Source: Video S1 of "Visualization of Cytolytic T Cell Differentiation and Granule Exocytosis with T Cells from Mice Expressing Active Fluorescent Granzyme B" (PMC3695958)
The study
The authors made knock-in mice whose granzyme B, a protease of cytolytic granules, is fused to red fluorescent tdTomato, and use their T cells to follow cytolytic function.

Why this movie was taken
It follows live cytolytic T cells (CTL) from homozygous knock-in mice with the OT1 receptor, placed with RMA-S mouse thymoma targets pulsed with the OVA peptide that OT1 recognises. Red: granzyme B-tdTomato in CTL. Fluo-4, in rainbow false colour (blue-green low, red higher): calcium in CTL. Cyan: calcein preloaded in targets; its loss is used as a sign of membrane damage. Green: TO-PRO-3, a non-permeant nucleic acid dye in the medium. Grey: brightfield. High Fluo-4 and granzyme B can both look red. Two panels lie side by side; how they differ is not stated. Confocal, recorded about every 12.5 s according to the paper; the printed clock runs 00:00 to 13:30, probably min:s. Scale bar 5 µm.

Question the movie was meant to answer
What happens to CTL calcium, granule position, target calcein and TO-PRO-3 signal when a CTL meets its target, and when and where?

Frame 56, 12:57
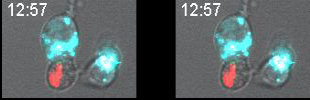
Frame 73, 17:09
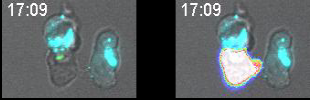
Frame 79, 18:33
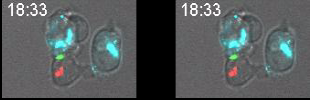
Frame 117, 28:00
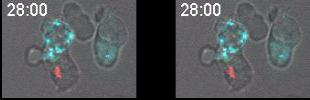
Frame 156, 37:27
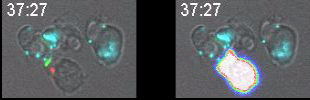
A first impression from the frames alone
TO-PRO-3 stays a discrete body at the synapse and seems to remain with the target when the CTL reshapes. Seen: from about 11:12 the dye forms one compact spot or crescent at the contact. It is bright at 18:33, 37:48 and 39:33. For about 25 min no deeper target staining is evident. At 45:51-52:09 the CTL has rounded or pointed elsewhere, yet the spot remains at its flank. Known: dye entering through a lasting pore would be expected to spread and bind nucleic acid deeper in the cell. TO-PRO-3 is also cationic. Inference: the spot may be deposited material rather than a pore. Candidates are leaked nucleic acid in the cleft, damaged membrane, or polyanionic secreted material such as serglycin-containing granule cores. If so, local TO-PRO-3 would report delivery or debris, not simply permeability. A transient lesion staining fixed local RNA remains possible.

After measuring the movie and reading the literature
A persistent dye patch at the killing contact
In one filmed killing event, a dye that lights up only in leaky cells forms a small patch at the killer-target contact about 24 minutes before the rest of the target visibly stains; the paper already reports this patch and says that what the dye binds is unknown.

None of the tests needed to decide cause can be run here: there is no 3D stack, membrane label, nuclease or second dye. What follows rests on one conjugate (1 of 1 filmed).

A cytotoxic T cell kills by releasing perforin and granzymes into the cleft it forms with its target. TO-PRO-3 should light up only when the target leaks. In this movie it first appears as a small patch at the contact, ahead of the granzyme B cluster. The first reader asked whether it is a deposit rather than dye entering through a pore.

The patch is real. It is faint from about 11:12, brightens near 17:00, and is detected in 51 of 53 distinct frames from 71 to 146. It stays about 1.1-1.45 by 1.65-2.0 um. Green inside the target stays near baseline until about 35:00 and then rises strongly, so the measure can see filling when it happens. Nine of those 53 frames have tiny internal flecks, so weak early entry cannot be excluded.

Attachment to the target is only half supported. As the T cell is drawn out and then rounds, the patch shifts outward: outside the bright T-cell body in 33 of 33 frames from 153 to 216 with two masks, but 26 of 33 with a third and 0 of 33 when the display halo is included. The cells never part. The patch also nearly vanishes near 28:00, recovers, is undetected in 20 of 20 frames from 246 to 273, and green then returns there. A single stable body is not shown.

The source paper already reports the patch, its lead over nuclear staining, its presence with wild-type T cells, and its absence with perforin-deficient T cells and with beads. It says openly that the bound component is unknown. These controls weigh against serglycin-containing cores, which should be released without perforin. Video S2 is too short to show this, but Figure 7C is negative in 7 of 7 panels, out to about 37 minutes. The bead data are not shown.

I favour local perforin damage with dye trapped near the lesion (about 60%, inferred). Leaked nucleic acid or debris in the cleft is next (20%), then granule material (12%). Later papers describe persisting secreted particles and brief perforin events, in other systems and without this dye. What is new is a few measurements and named candidates for a published, acknowledged puzzle.

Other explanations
1. Target nucleic acid leaked through perforin lesions into the cleft, or membrane debris: about 20%. For: fits perforin dependence and compactness. Against: nothing places it outside the target; no enzyme test.
2. Secreted granule material (serglycin, particle shells) binding the cationic dye: about 12%. For: compact, between granules and target, shifts outward from the CTL body. Against: the paper reports none with perforin-knockout CTL or with beads despite degranulation; knockout panels 7 of 7 negative. The patch contains no visible granzyme red. I found no paper showing TO-PRO-3 binds such material.
3. Display or optical artefact as the whole explanation: under 5%. Green sits 3.4-4.8 um from the red centroid and occurs in WT CTL without tdTomato. Focus probably contributes to the intensity swings.
The remaining few percent: unlisted causes, including free concentrated dye, which the paper mentions.

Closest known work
Nearest: PMC3695958, the source paper (opened): same movie, same event, same doubt about what the dye binds. Left as new: only the size, interior and edge measurements on one conjugate, and the named granule-core/debris candidates.
PMC8873490 (passages opened): multicore granules release particles that stay on a bilayer; no TO-PRO-3, no target cell in that assay.
PMC7519227 (passages opened): NK/CTL particle secretion; no nucleic acid dye in the passages read.
PMC8410835 (passages opened): perforin events in B16F10 targets are transient (median 30 s) and mostly survived; no local dye patch in the passages read.
PMC10869718 (passages opened): perforin-dependent PI entry into targets; no local patch in the passages read.
PMC6881447 (passages opened): CTL membranes resist perforin; no local patch in the passages read.
PMC3860100 (passages opened): only cites Lopez et al. 2013 (Blood; J Immunol), which I could not open. The source says its ref. 57 showed local propidium iodide diffusion into fibrosarcoma targets; I could not confirm that reference's title.

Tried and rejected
Displacement correlation to assign the patch to one cell: uninformative. First edge and interior analysis used a wrong column and failed. A check's interior measure was contaminated by calcein and was replaced in a check. A single CTL mask was rejected: the halo mask gives 0 of 77 frames outside. Area 187 px at frame 176 is a merge with nuclear stain and was excluded. Video S2 as a full negative was rejected as too short. Ten searches found no paper on TO-PRO-3 binding CTL granule cores; titles and abstracts only, so weak evidence of absence.

